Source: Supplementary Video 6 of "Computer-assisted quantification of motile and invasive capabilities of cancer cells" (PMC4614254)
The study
The authors build 2D and 3D cell culture assays with automated image analysis to measure cancer cell motility, and test how medulloblastoma (a childhood brain tumour) cells respond to growth factors and cytokines.

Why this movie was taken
It is live imaging for the 3D spheroid assay, with an unstimulated spheroid filmed separately. Human DAOY medulloblastoma cells were grown into a spheroid in a hanging drop, embedded in bovine collagen I and given 30 ng/ml EGF. The cells stably express lifeact-EGFP, which labels F-actin. Fluorescence is shown in inverted greyscale, so darker means more signal. Single panel, widefield fluorescence microscope, one frame every 30 min for 18 h; the printed clock ends at 17:59 (h:min). Scale bar 100 µm.

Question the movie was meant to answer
How do the cells of a collagen-embedded spheroid behave over 18 h in the presence of EGF, and do any change position relative to the spheroid?

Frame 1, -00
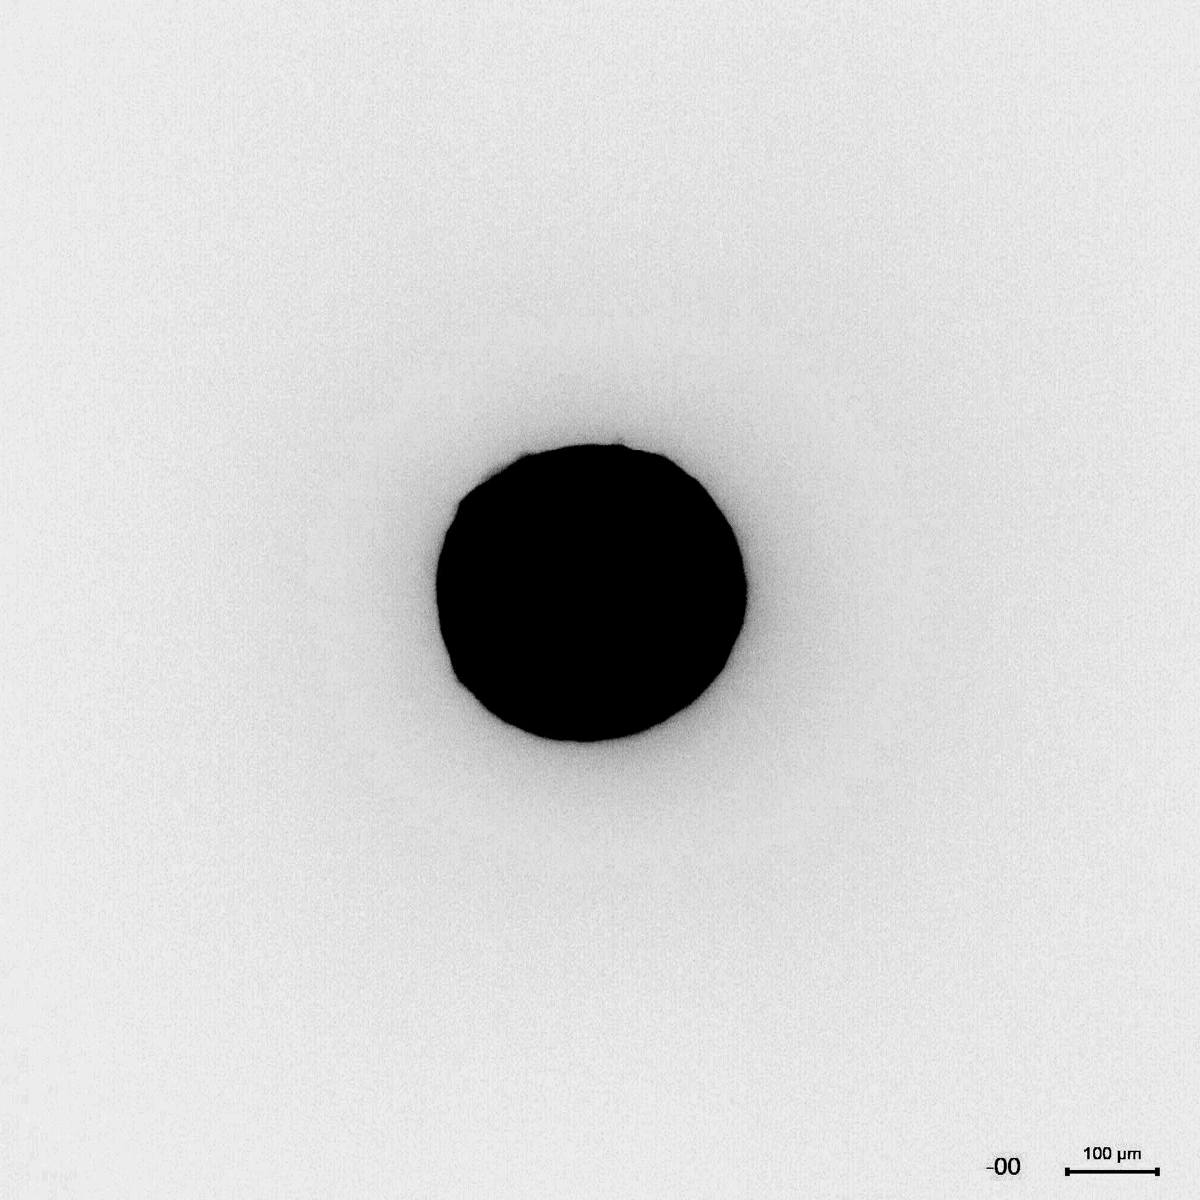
The DAOY medulloblastoma cells are still packed into one cohesive ball, the starting state for an invasion assay. In a spheroid, cells are held together by cell-cell adhesions and cortical actomyosin tension, which together round up the aggregate, while the surrounding collagen I offers fibres that integrins can grip. EGF is known from other work to activate EGFR and, through Ras-ERK, PI3K and Rac, to drive actin polymerisation into protrusions and loosen cell-cell contacts; proteases can widen paths through the matrix. The experiment asks whether EGF-treated rim cells convert that signalling into protrusion, traction and departure into the gel, with lifeact-EGFP reporting their F-actin.

At this point none has left. The spheroid is about 330 µm across with a nearly circular, sharply bounded margin, and the collagen around it holds no labelled cells. The only irregularities are shallow facets and a tiny bump on the upper rim, which could be a surface cell bulging or starting to probe the matrix, though one frame cannot tell. The interior signal is saturated, so cell rearrangements inside are hidden; the soft halo is probably out-of-focus light from the thick spheroid. The clean rim therefore provides the baseline against which any outward movement can be judged.

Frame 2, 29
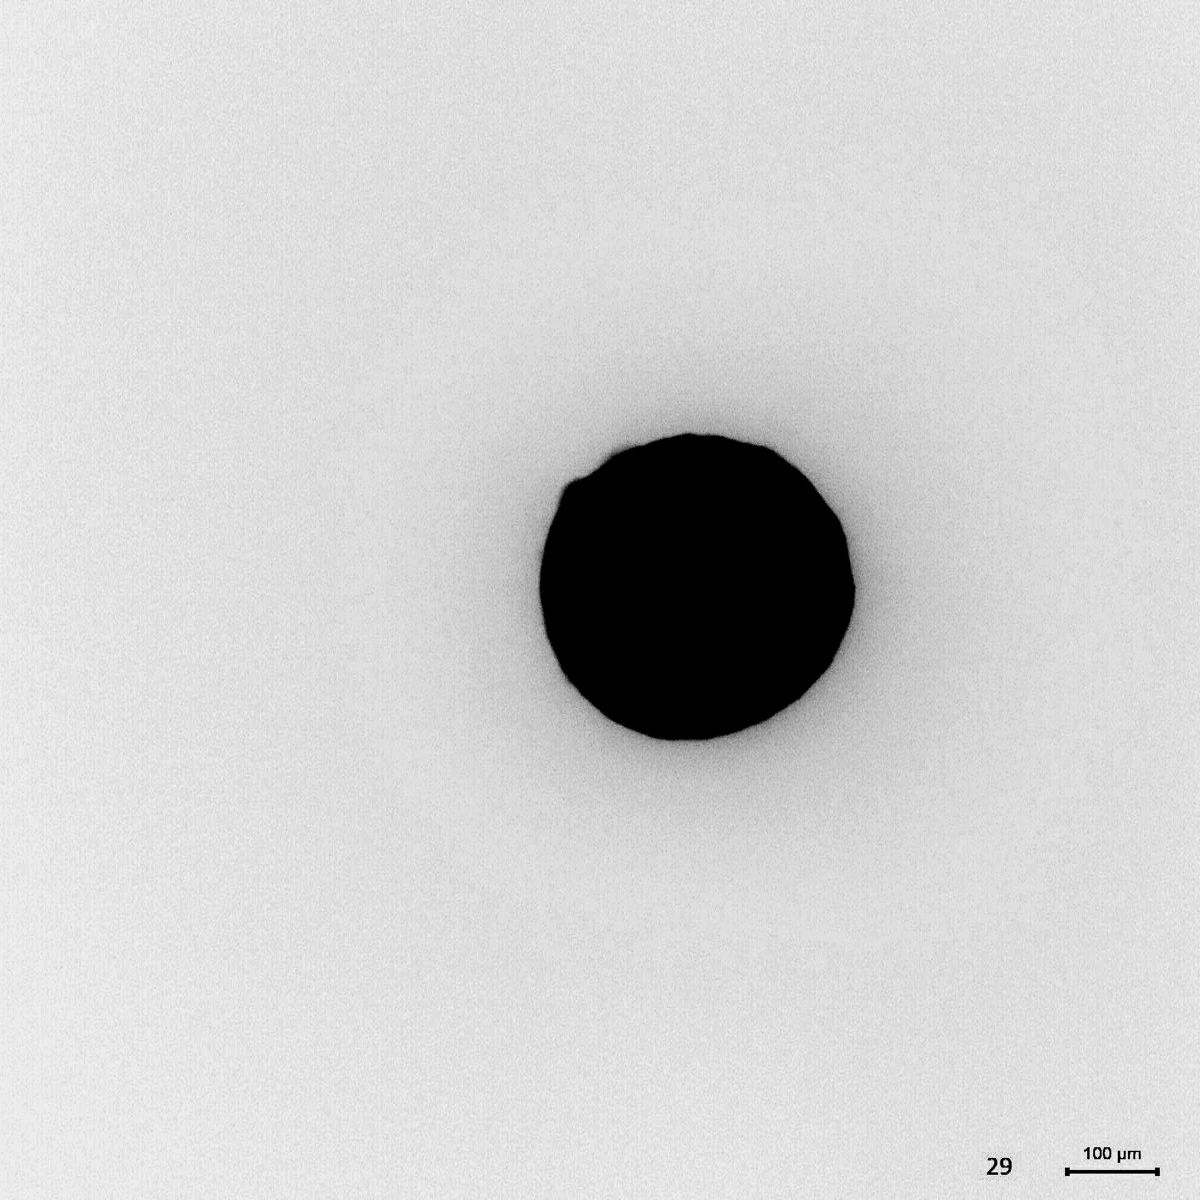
The DAOY cells still hold together as one ball after about half an hour, and none has entered the collagen. The whole spheroid now lies about 110 µm to one side with its outline largely preserved. Cells crawling individually could not carry an intact aggregate that far in 29 min, so the gel or stage probably moved, and this displacement should not be counted as migration.

The rim shows the only local change. The shallow corner on its upper left has become a rounded shoulder beside a small dent, as if one or a few surface cells are bulging outward. This could be early actin-driven protrusion or loosening of contacts under EGF, but a slight tilt or refocusing of the shifted spheroid could also expose it. The tiny bump noted earlier on the upper rim is no longer distinct, so it was not a lasting protrusion. The mean diameter is less than 2% larger, too little to establish expansion given the saturated signal.

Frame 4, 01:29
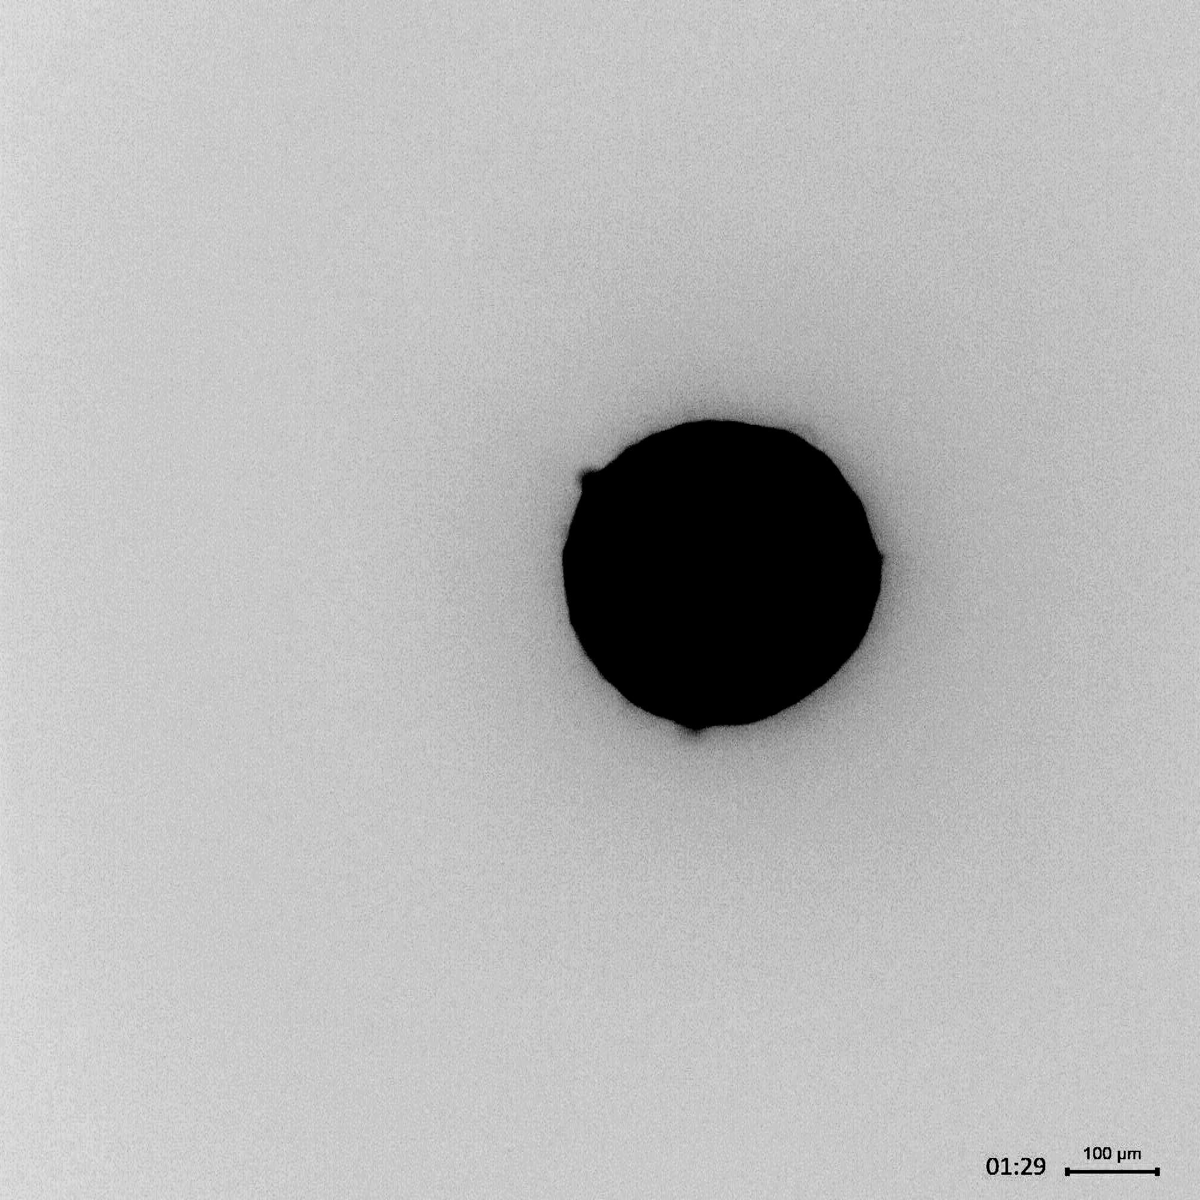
Individual rim cells now seem to be starting to push outward while the bulk of the DAOY spheroid stays cohesive. The upper-left shoulder has narrowed into a distinct knob by about one hour and persists at 01:29, roughly the width of one cell and still joined to the aggregate. Its persistence and sharpening while the rest of the outline is kept make a tilt or refocus less likely than before. A smaller bump has appeared on the lower rim, and a slight corner on the right has become a tiny point. These two are newer and weaker evidence, because the whole image also darkened in this frame, which can make faint edges easier to see.

Probably a few surface cells are extending F-actin-rich protrusions and gripping collagen through integrins, though blebbing could look similar. No cell has detached, and the diameter is essentially unchanged, so this is at most initiation of invasion. The whole spheroid's slower drift of about 30 µm is again not migration.

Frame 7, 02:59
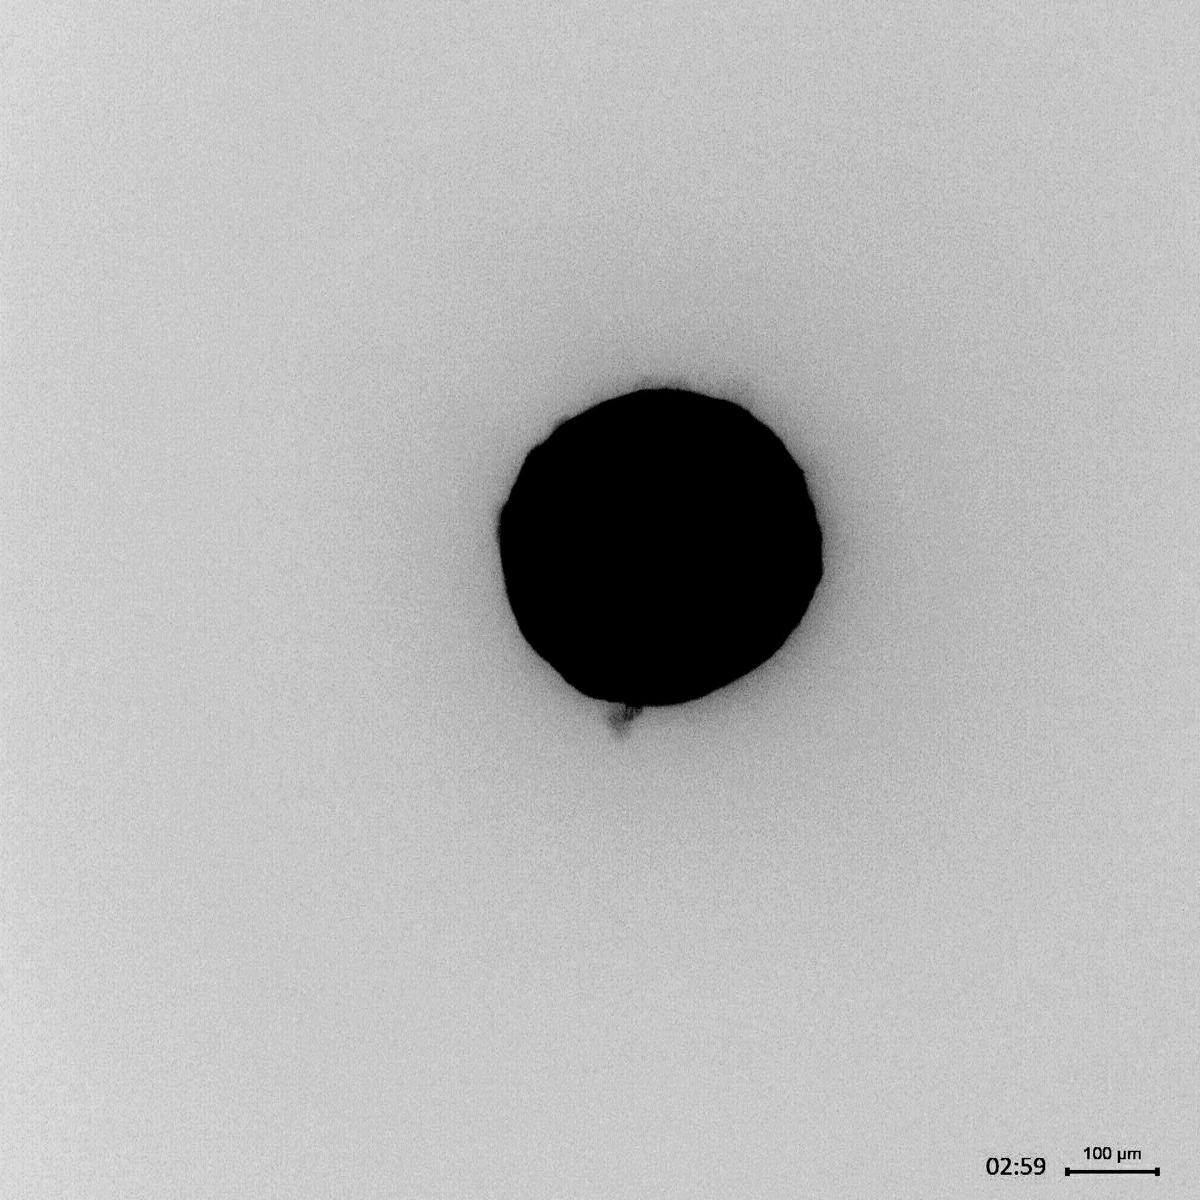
One DAOY cell, or a protrusion from it, is now extending into the collagen from the lower rim. The small bump there grew outward step by step over 90 min to about 30 µm, with a narrow, possibly split base and a fainter, splayed tip. This shape fits an actin-based protrusion exploring and gripping fibres better than a rounded bleb. Lifeact shows that F-actin is present, but not whether the cell body has followed or whether EGF caused the extension. The base still joins the spheroid, so no cell has detached.

The upper-left knob instead flattened back into the rim within the first hour, so my earlier ranking was wrong: that site was transient, and the weaker-looking lower bump has lasted. Probably many rim cells probe and few gain stable traction. Faint fuzz along the top may be more thin protrusions or out-of-focus cells. The spheroid is slightly taller, but its roughly 70 µm shift as a unit is again not invasion.

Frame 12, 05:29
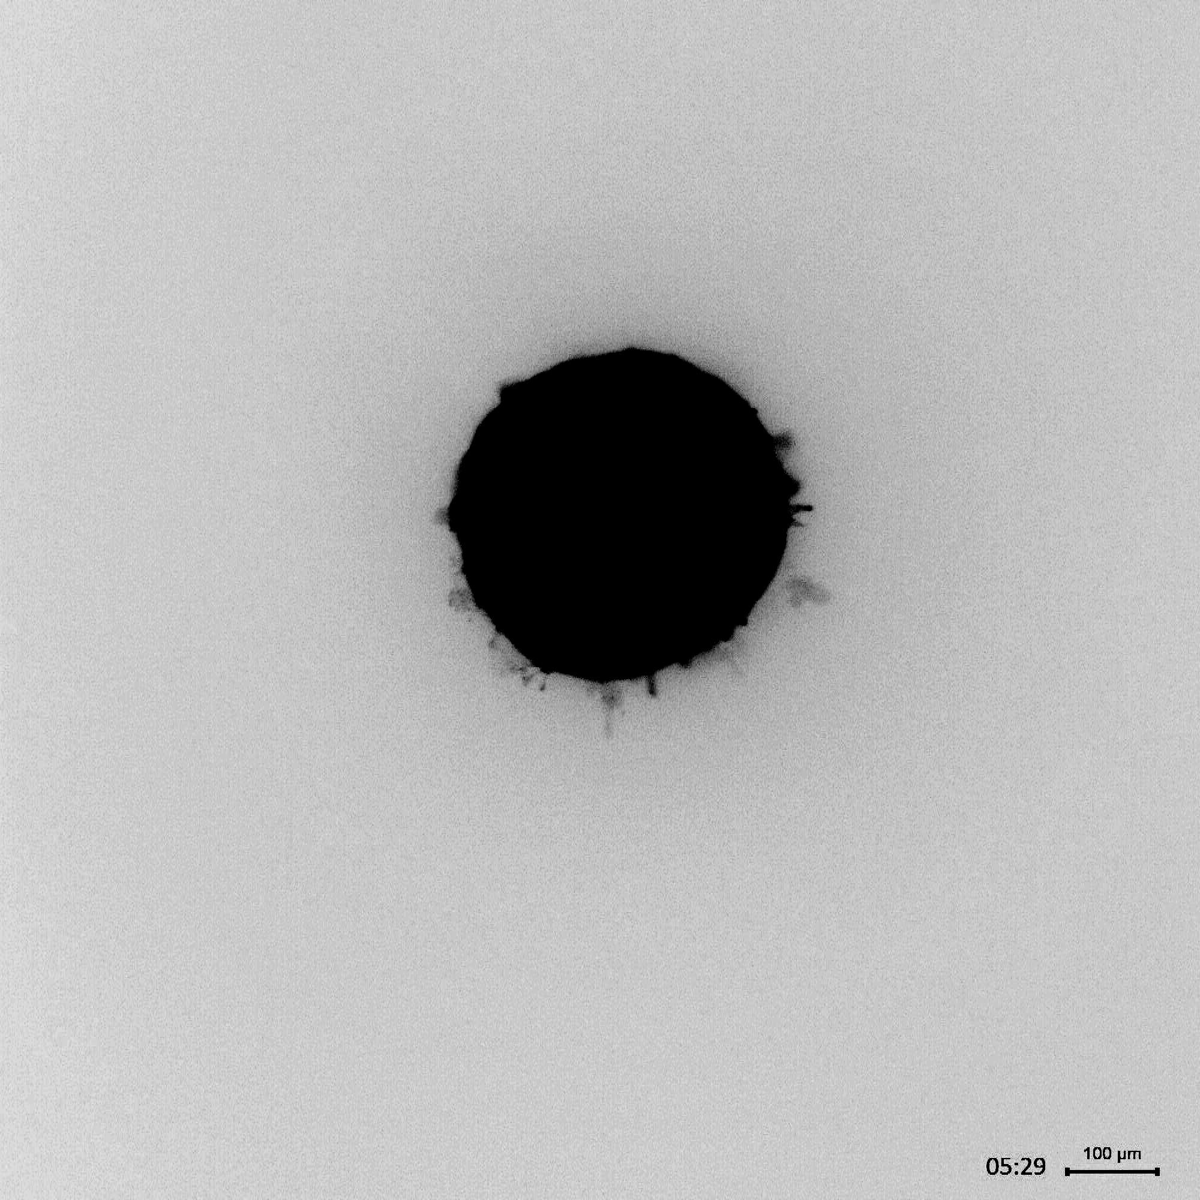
Invasion has spread from one site to many: DAOY cells around the lower and lateral rim are now sending F-actin-rich processes into the collagen. The first lower process persists and has lengthened to about 60 µm, with a broader, fainter base and a thin tip, as if a cell body is following a leading protrusion. New sites stay sparse until about 04:00, then multiply quickly, including short spikes on the right and clustered processes at the lower left. The upper-left site, flat at 02:59, bulges again from 04:29, so a failed protrusion does not silence that stretch of rim.

One lower-right cell probably has left. It appears as a rim bump at 04:29, moves outward at roughly 25 µm/h relative to the spheroid, and now shows a narrow gap behind it, though an out-of-focus tether could remain.

The uneven onset suggests cells gain matrix traction and loosen contacts individually. EGF is not required for this step, since the separately filmed unstimulated spheroid has rim processes from its first frame and a free cell by 02:59. The roughly 5% wider mass could reflect spreading or brighter saturated signal.

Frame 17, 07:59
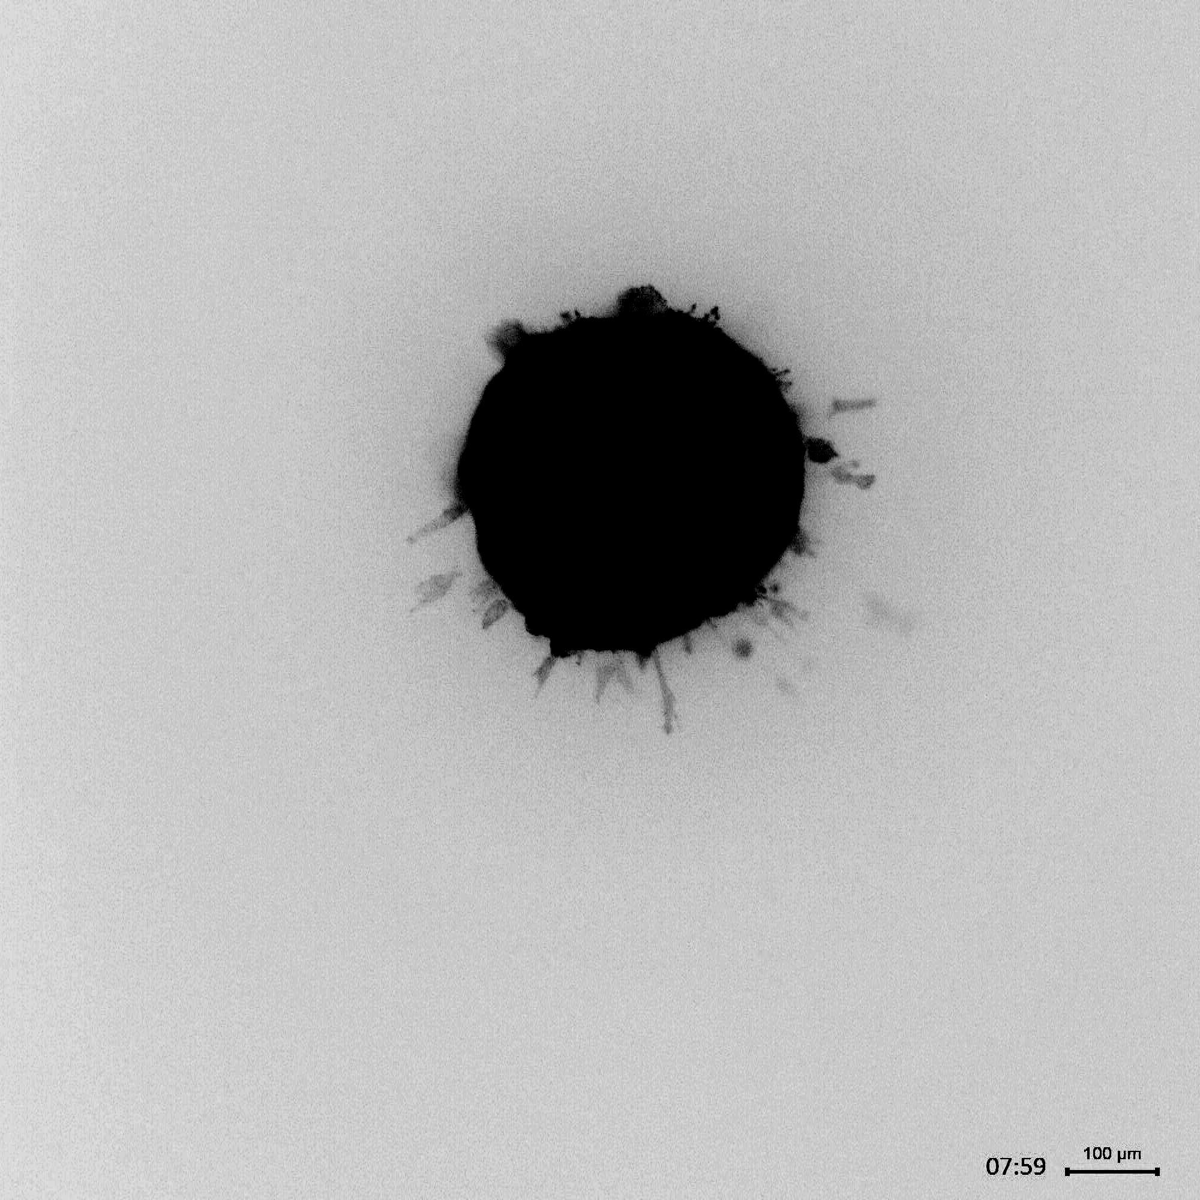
DAOY cells are now leaving the spheroid individually. The lower-right cell keeps moving out at about 35–40 µm/h relative to the spheroid and lies over 100 µm from the rim, so its detachment is now convincing; its fading probably means it is leaving the focal plane. Upper-right and lower-left cells have also advanced from rim positions at roughly 10–20 µm/h and show clear gaps behind them. On the right, a site that was only a short spike at 05:29 has become a free, forked cell by 06:59. Most free cells are elongated and aligned outward, suggesting mesenchymal-type migration: actin-driven extension and integrin grip at the front, with actomyosin pulling the rear free; the lower-left cell is broader, with a pointed front.

Protruding early does not guarantee leaving: the first lower process has forked without advancing, while its neighbour has stretched to about 80 µm and still reaches the rim. The upper rim, quiet until about 07:00, now bears a broad knob and beaded spikes, and the upper-left site keeps bulging. The core has widened slightly, from about 350 to 365 µm, so the loss of a few cells does not shrink it.

